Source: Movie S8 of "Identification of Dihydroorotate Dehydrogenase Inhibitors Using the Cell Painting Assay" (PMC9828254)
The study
The authors use image-based morphological profiling to look for small molecules that act on the pathway by which cells make new pyrimidine nucleotides, including the mitochondrial enzyme DHODH. Selected compounds are then tested in growth assays with or without added uridine, from which cells can make pyrimidines without that pathway.

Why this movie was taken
It belongs to a set comparing cells given DMSO, brequinar (a known DHODH inhibitor), compound 2 or compound 7, each with and without uridine. If S8, the human HCT116 cells received 10 µM compound 7 plus 100 µM uridine. Single panel, label-free grey-scale IncuCyte images, no fluorescent marker. The printed clock runs from day 0, 0:00 to day 3, 1:00 (73 h), about one image per hour judging by the number of distinct frames. Scale bar 300 µm; field 1.70 x 1.27 mm.

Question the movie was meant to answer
How do cell number, cell shape and the area covered by cells change over about three days under this treatment?

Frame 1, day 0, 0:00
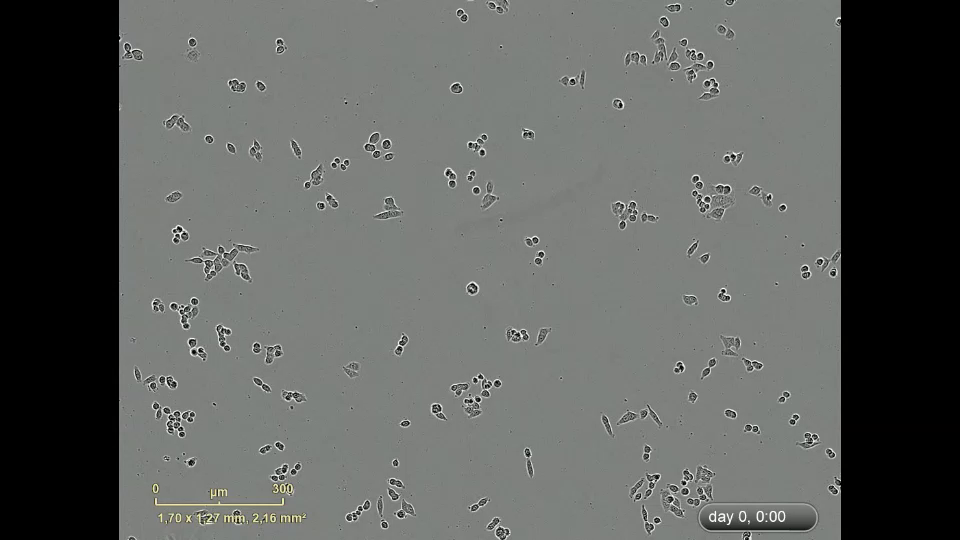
These are HCT116 cells, a human colon carcinoma line that grips the substrate, flattens and normally divides about once a day (known from other work), building epithelial islands. Each doubling needs pyrimidine nucleotides for DNA, RNA and the UDP-sugars and CDP-lipids used in glycosylation and membranes. Cells can make them de novo, with DHODH in the inner mitochondrial membrane oxidising dihydroorotate to orotate and passing the electrons to ubiquinone, or can import uridine and phosphorylate it to UMP, bypassing DHODH. If this is movie S8, compound 7 challenges the cells while uridine keeps the salvage route open. Sustained growth would fit a pyrimidine-specific block that uridine rescues, but only the arm without uridine can show that there was a block.

At the start the population is sparse and incompletely spread, leaving most of the substrate bare. Many cells are still compact and round with bright rims, singly, in pairs or in small clumps, while others have flattened into spindles or polygons and touch neighbours. So many round cells at once probably reflects recent seeding more than mitosis, though some pairs could be new daughters. Little debris is visible, so there is no sign of widespread death. This is the baseline; one frame cannot reveal a drug effect.

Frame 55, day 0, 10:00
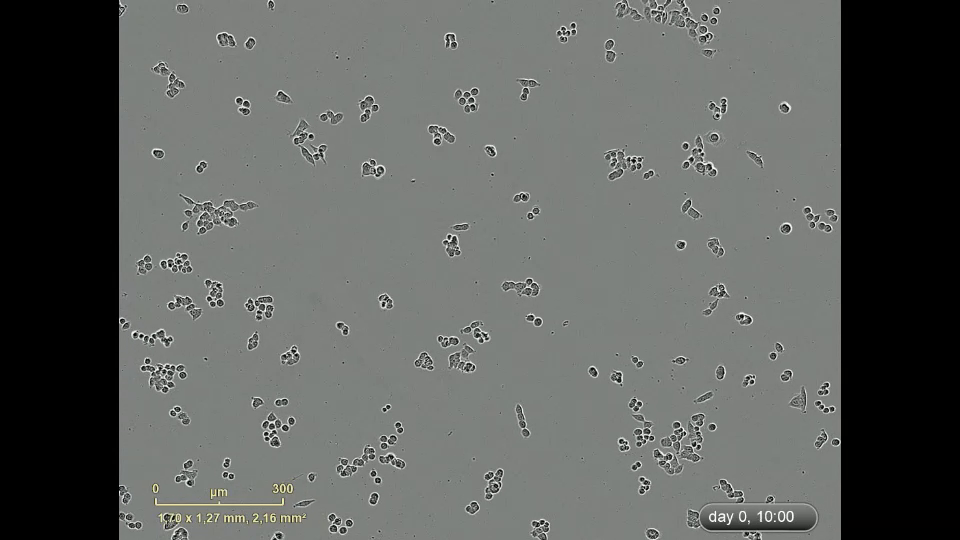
The cells are slowly enlarging their islands, while many remain poorly spread. Some groups gain cells over these ten hours, and several clumps become compact rosettes of touching cells, so division is probably under way, though migration or settling cells could also add members. In the star-shaped island, cells draw in and round up at 4 to 5 h, then push out long processes again as the group grows. Mitotic rounding of several cells or temporary contraction of actomyosin could explain this. A small round clump beside it disappears by 2 h, probably because it was never firmly attached.

Persistent rounding weakens the earlier idea that recent seeding alone explains it; mitosis is also too brief. Weak adhesion to the substrate relative to neighbours is a likely contributor. Debris stays sparse, arguing against an acute toxic response. Because ten hours is less than one usual cycle and existing nucleotide pools may buffer a block, uridine rescue cannot yet be judged; the field also shifted, making whole-field counts unreliable.

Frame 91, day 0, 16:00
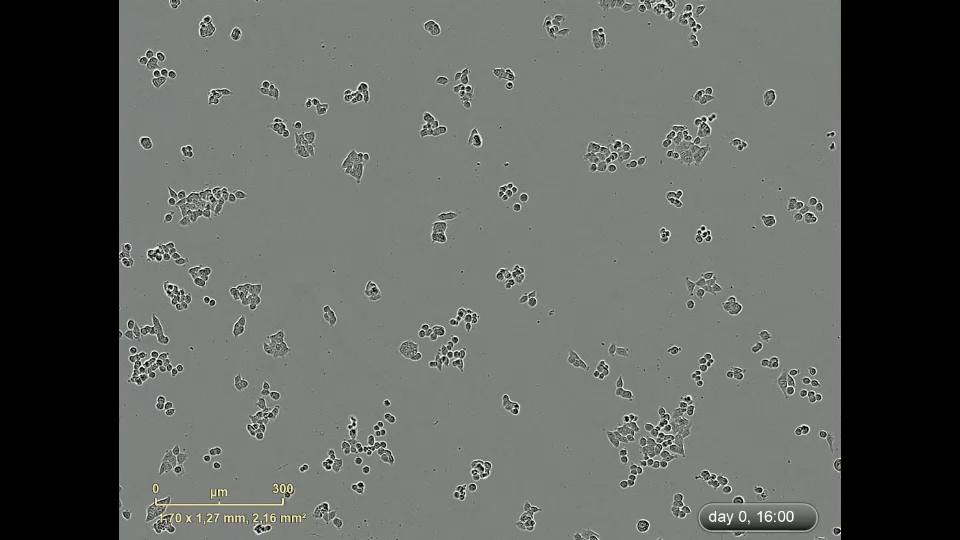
Some islands now shift from loose clumps of round cells toward flat epithelial patches. In one small island left of centre, rounded cells spread from about 12 to 15 h into a thin, ragged-edged sheet whose internal boundaries become hard to see. A neighbouring clump closes its gaps by 16 h. Integrin adhesions and actin-driven lamellipodia probably pull these cells outward while cadherin junctions hold them together.

The behaviour is uneven and reversible: the large rosette near the left edge loses most of its flattened cells by 13 h and stays largely round, while the star-shaped island keeps its spread cells and fills in. Weak adhesion is therefore not a fixed state of the whole population, as the last note might suggest.

Covered area can thus rise without division, so it overstates proliferation here. Spreading needs little new DNA and says little about uridine rescue. Widespread death is still not visible.

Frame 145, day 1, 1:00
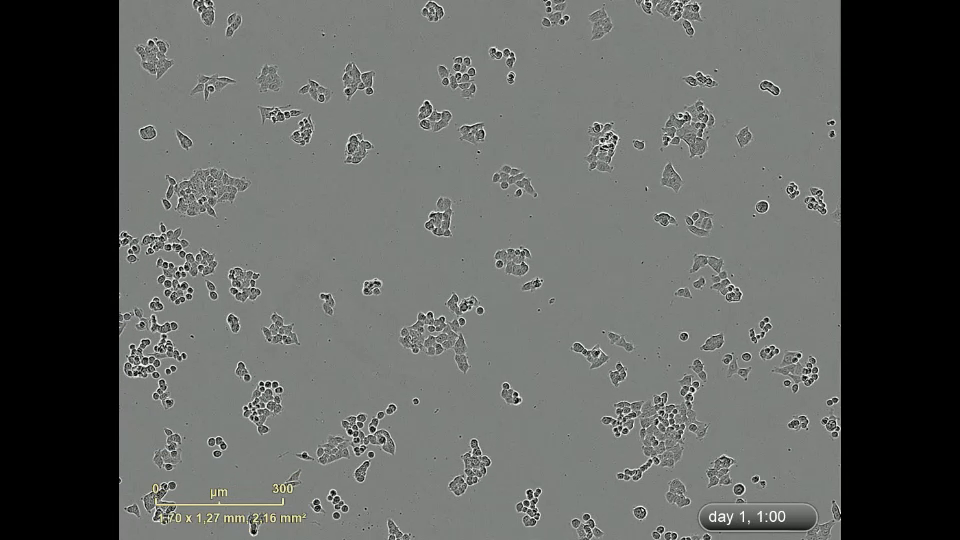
The cells are now proliferating, and islands alternate between spreading and rounding as they enlarge. Small isolated groups show this best: left of centre, a tight clump spreads by 20 h and becomes a rosette of more, smaller round cells by 22 h. To its right, an elongated pair resolves into several round cells by 19 to 20 h, then partly respreads by 23 h. Daughters dividing and slowly reattaching explain this better than contraction alone. Sister cells probably divide close together, so much of the reversible rounding I attributed to weak adhesion may be clonal waves of division, though rounding that lasts hours still suggests slow respreading.

Not every division succeeds. An unusually large round cell near the right side, already single at 2 h, constricts into three lobes at 17 h and two at 18 h, then is one larger sphere again at 19 h. That is most simply a multipolar cytokinesis that failed, which would leave one cell with several genomes.

Islands also grow by joining: near the centre, a flat patch and adjacent clumps become one sheet, probably sealed by cadherin junctions, while the large upper-left island flattens.

Division about a day in, with little visible death, means these cells have enough pyrimidines to keep dividing so far. Whether that comes from uridine salvage, residual synthesis or stored pools cannot be told here.

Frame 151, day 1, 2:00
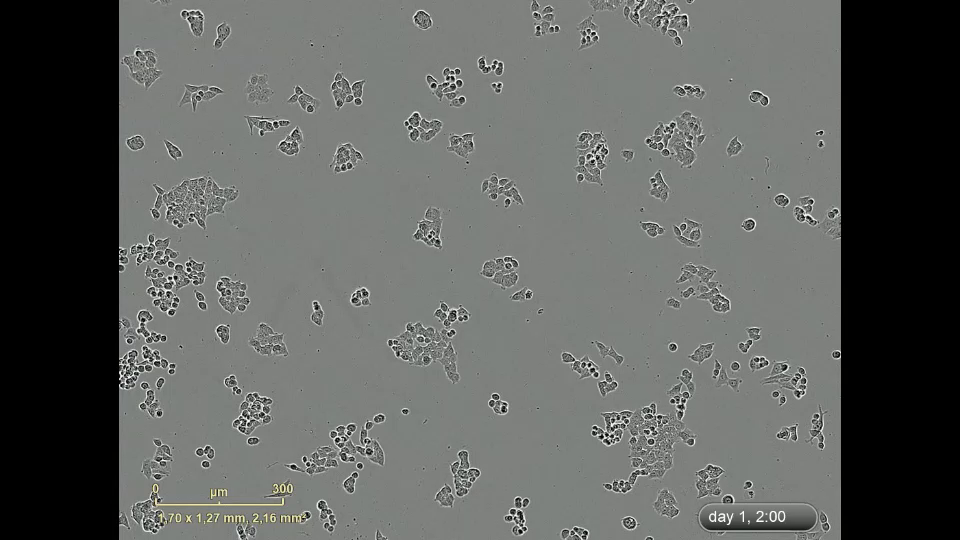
Individual cells are still dividing while their islands remodel, and this single hour is short enough to catch steps of both. In a small spiky group near the upper left, above the large flat island, one round cell sitting among spread neighbours is replaced by two smaller round cells, most simply a mitotic cell that has completed cytokinesis. A similar small pair appears at the lower edge of the large flat island.

Other cells change shape without clear division. Just above that island, a loose cluster of round cells packs into a compact dome with blurred boundaries, probably through cadherin adhesion and cortical tension. Near the top, a flat patch of four or five cells gains about six small round ones within the hour while part of it stays flat. More cells are outlined than before, so at least some divided together, as the idea of clonal waves predicts; contraction alone would not add cells. The dome shows that compaction also contributes to reversible rounding.

Death remains inconspicuous. Completed division shows this cell line can still finish its cycle here, but one hour reveals nothing new about uridine dependence.

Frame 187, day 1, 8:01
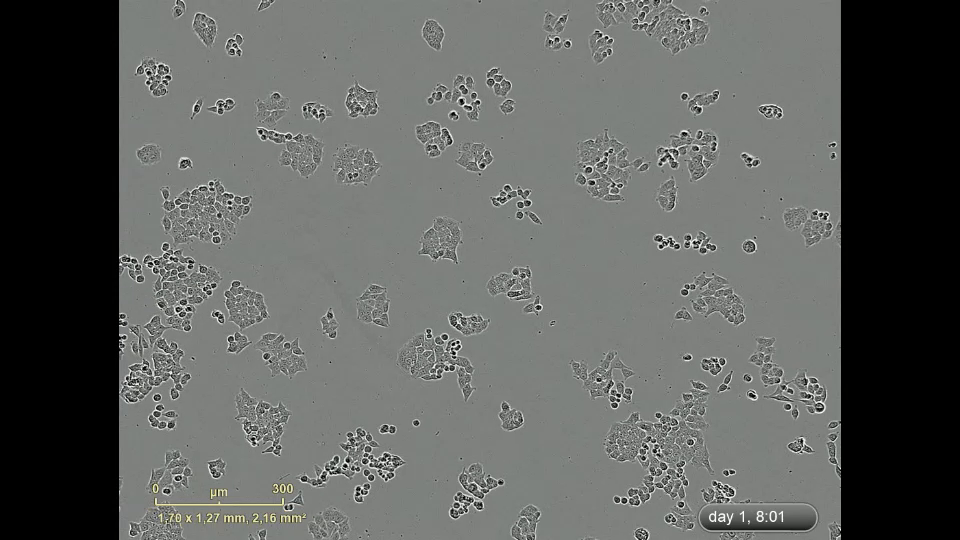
The islands keep growing by alternating division and spreading, and over these six hours spreading wins in many places. Left of centre, an isolated clump of a few round cells starts to flatten by 3 to 4 h and is a thin patch of tightly joined cells by 8 h. A larger rosette below it loses its rounded outline, sends out pointed protrusions and takes in a small neighbouring clump that flattened against it. Integrin-based adhesion and actin-driven protrusion probably drive this, with cadherins sealing the contacts.

Other groups go the opposite way. Right of centre, two small spread groups become a row of more numerous, smaller round cells by 6 h and remain round at 8 h. That fits near-synchronous division of related cells followed by slow respreading, since mitosis itself should take about an hour; contraction alone would not add cells.

At 32 h, proliferation continues without obvious death, so pyrimidine supply still supports division, by whatever route.

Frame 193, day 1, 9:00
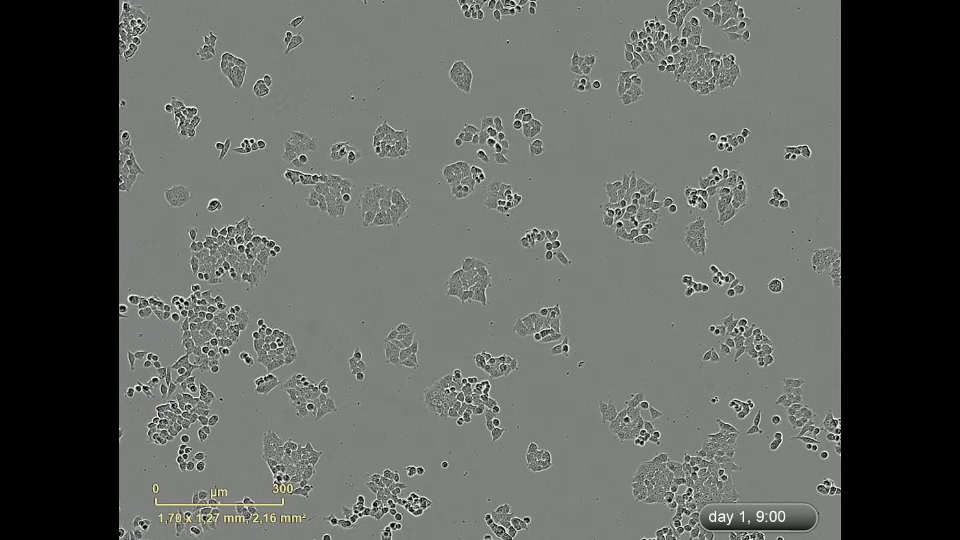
Cells inside already flat islands are now entering and completing mitosis, so growth no longer depends on whole clumps rounding together. In the angular island left of centre, one round cell gives way to a pair of smaller ones and a previously flat cell has rounded up. The neighbouring smooth-edged island gains a small round pair in its interior and several round cells along its upper rim. Between them, a small group acquires a row of small round cells on one side while its other side stays flat. Mitotic cells probably dismantle their focal adhesions and stiffen their cortex, while neighbours hold the sheet in place.

Re-adhesion also continues: near the upper left, a rosette of round cells becomes a more compact, partly spread clump. The divided groups right of centre remain largely round, so respreading still takes hours in some lineages.

Widespread death is not visible at 33 h. Continued division fits adequate pyrimidine supply, but its source remains unresolved.

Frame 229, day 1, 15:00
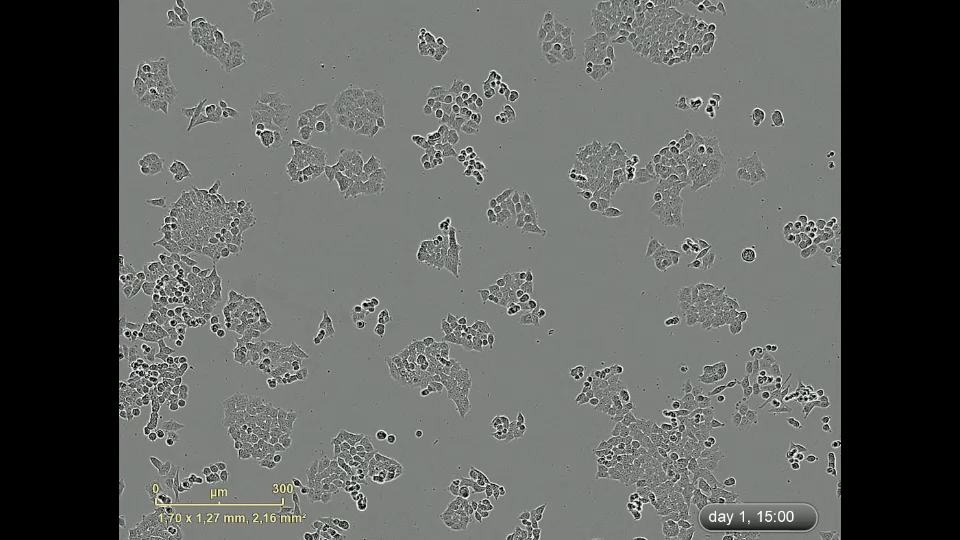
The cells are both dividing and consolidating, and on balance the large islands become broader, denser sheets. In the large upper-left island, round cells keep appearing along the rim and are absorbed from about 12 h, so that by 15 h it is a compact sheet of small, tightly packed cells. The island below gathers many round cells until 14 h, then starts flattening on its right side. Right of centre, a small patch fuses with the larger island above it, probably through cadherin contacts. The row of divided groups is finally respreading: its left group is flat by 12 to 13 h, while cells in the other are still round at 15 h, nine hours after they were first seen round.

Division can also open an island: a flat patch of about nine cells left of centre becomes a ring of some fifteen smaller round cells by 14 h and sits as separate groups at 15 h. The gain in number makes division the main cause, with daughters briefly losing hold of the substrate and each other.

The large round body near the right side has stayed there since 2 h, apart from its brief lobed stage at 17 to 18 h on day 0. That is far too long for ordinary mitosis, so it could be an arrested or giant cell, or a tight ball of cells. Widespread death remains absent, so pyrimidine supply still appears adequate.

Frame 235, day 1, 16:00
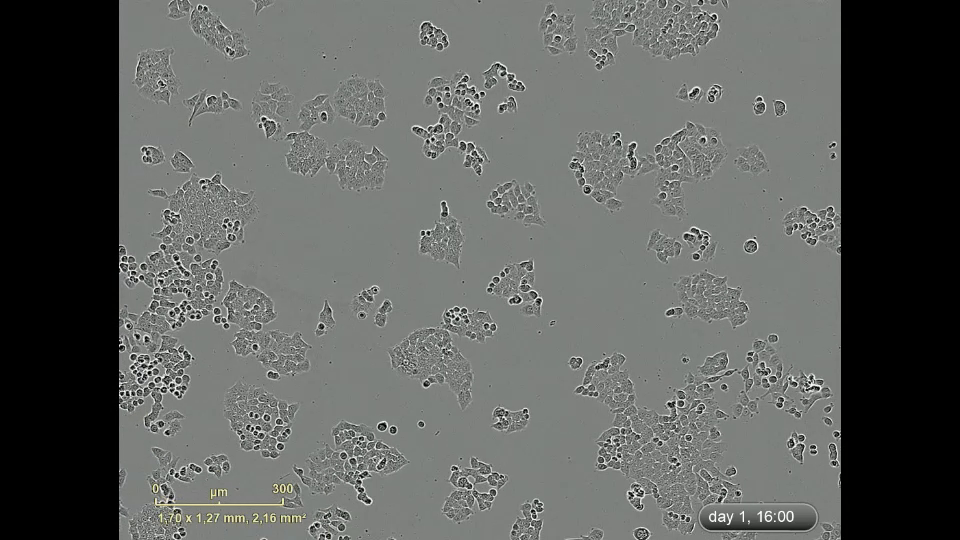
Mitosis and respreading are running side by side in neighbouring islands within this hour. In the flat sheet at lower left, which had only a couple of small round cells at 15 h, several single and paired small round cells now occupy the lower half. These are most simply cells that rounded and, in the pairs, completed cytokinesis. Related cells with similar cycle timing could produce such a local burst, though this is a guess.

Just above it, the two adjoining islands do the reverse: most round cells along their rims flatten into the sheet, probably as daughters rebuild integrin adhesions. Reattachment can therefore be much faster than the nine hours seen right of centre.

The crowded island at the left gains round cells across its previously flat right side, so the flattening I reported there at 14 to 15 h was not sustained. The large round body near the right side persists, still unexplained. Pyrimidine supply still appears sufficient for division, by an unresolved route.

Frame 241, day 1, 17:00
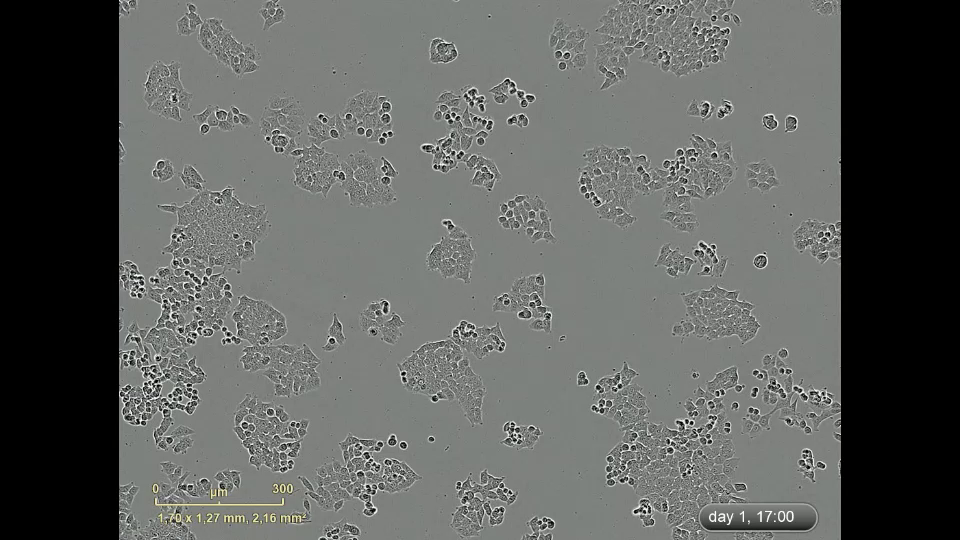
Cells that rounded in the last burst are already flattening while new ones round up elsewhere, so mitosis moves between islands within an hour. In the flat sheet at lower left, many of the small round cells of 16 h have settled into the sheet, while a few larger round cells appear in its upper, previously flat part. Quick reabsorption supports division, with daughters rebuilding integrin adhesions. A doublet on the lower edge of the island above also appears to have flattened into it.

Near the upper left, a smooth flat island gains several round cells along its right rim, probably entering or completing mitosis. Near the top, a rosette of separate round cells compacts into one smooth-edged dome, probably through cadherin adhesion and cortical tension; division need not be involved.

The crowded left island spreads along its upper right, but its lower part stays round around a cell-free gap, so adhesion differs within one island. The large round body persists. Widespread death is not visible, and uridine dependence remains untested.

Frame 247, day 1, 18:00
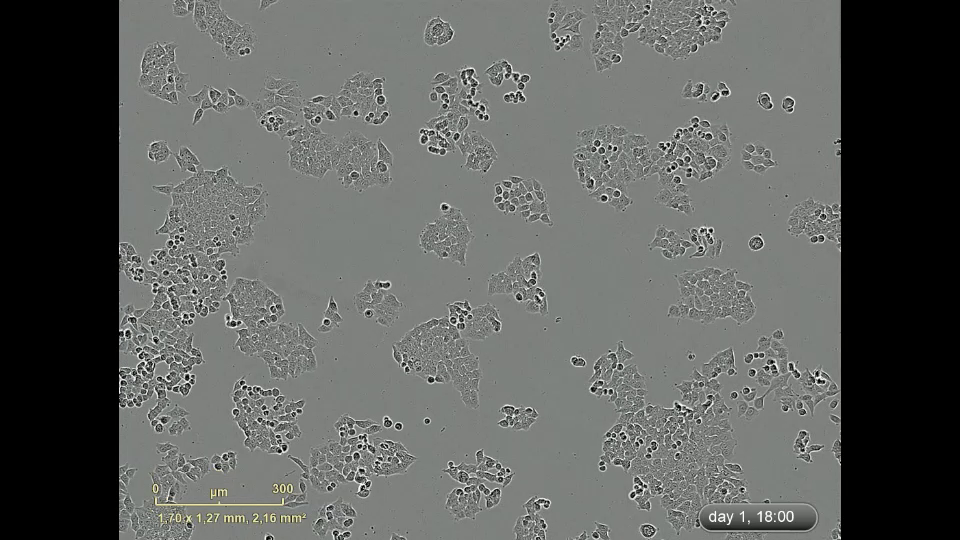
Cells that had rounded by 17 h are now completing division, which gives a clearer two-step sequence than earlier hours did. In the upper part of the lower-left sheet, the few larger round cells of 17 h give way to many smaller ones in pairs and short rows, as expected if mitotic cells split into daughters; other neighbours probably rounded too. A gap opens among them, probably because rounding cells pulled away from their contacts. The small patch left of the top-right island shows the same change along its lower edge.

The smooth-edged island above is one step behind, with several round cells newly raised from its flat lower-right part. It also now touches the crowded left island, and some bridging round cells sit against its edge.

In the crowded island, some cells below its centre flatten, but the ring around the gap stays round. The large round body persists. Division continues without widespread death, so pyrimidines still appear sufficient, whatever their source.

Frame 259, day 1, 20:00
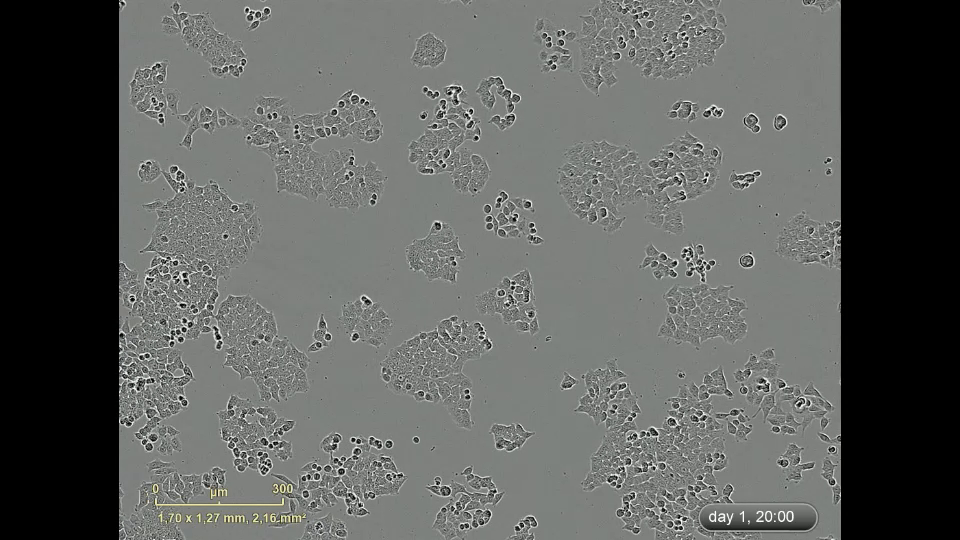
Respreading now dominates in the crowded left island: the ring of cells around its gap, round at 18 h, flattens over two hours and largely closes the gap, leaving scattered round cells. The poor adhesion I inferred there was therefore temporary, and slow reattachment after division is a likelier cause.

In the lower-left sheet, most small round cells in the upper part are absorbed, supporting their reading as daughters, while round cells now cluster along its lower edge. The two adjoining islands above it become one nearly continuous sheet, probably sealed by cadherins. Near the centre, an isolated round doublet spreads into a pointed cell or pair, showing that detached-looking cells can still adhere.

Elsewhere, a small group right of centre becomes a cluster of many small round cells, consistent with division, whereas the flat rosette above it contracts. The large round body has now persisted about 42 hours, excluding ordinary mitosis. Widespread death remains absent, and pyrimidine supply still appears adequate.

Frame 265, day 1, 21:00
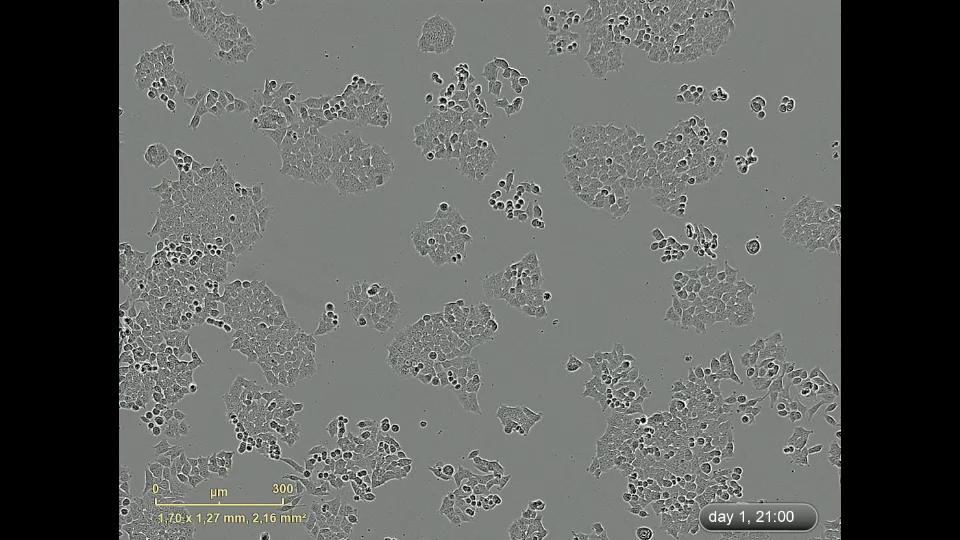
Daughter cells are respreading while other cells round up to divide. Right of centre, the cluster of many small round cells elongates and starts to flatten, which supports my reading of it as new daughters. The spread cells beside it now round up, while the group above, already contracted, loosens into separate cells, so contraction could also explain part of this.

Small groups show the steps best. In the pointed group left of centre, the tapered cell retracts into a ball, probably entering mitosis, while a round cell beside it appears to give way to smaller ones and a third flattens. Near the right side, a compact body that had stayed in one piece since about 10 h separates into three or four smaller cells within this hour. An ordinary division gives two and is not preceded by ten hours of rounding, and this body formed from a clump of small round cells, so a tight ball coming apart is likelier than a single mitosis.

In the lower-left sheet, several round cells along the lower edge flatten, presumably by rebuilding integrin adhesions. The large round body persists at about 43 hours. With divisions continuing and no widespread death, pyrimidines still appear sufficient at 45 h, whatever their source.

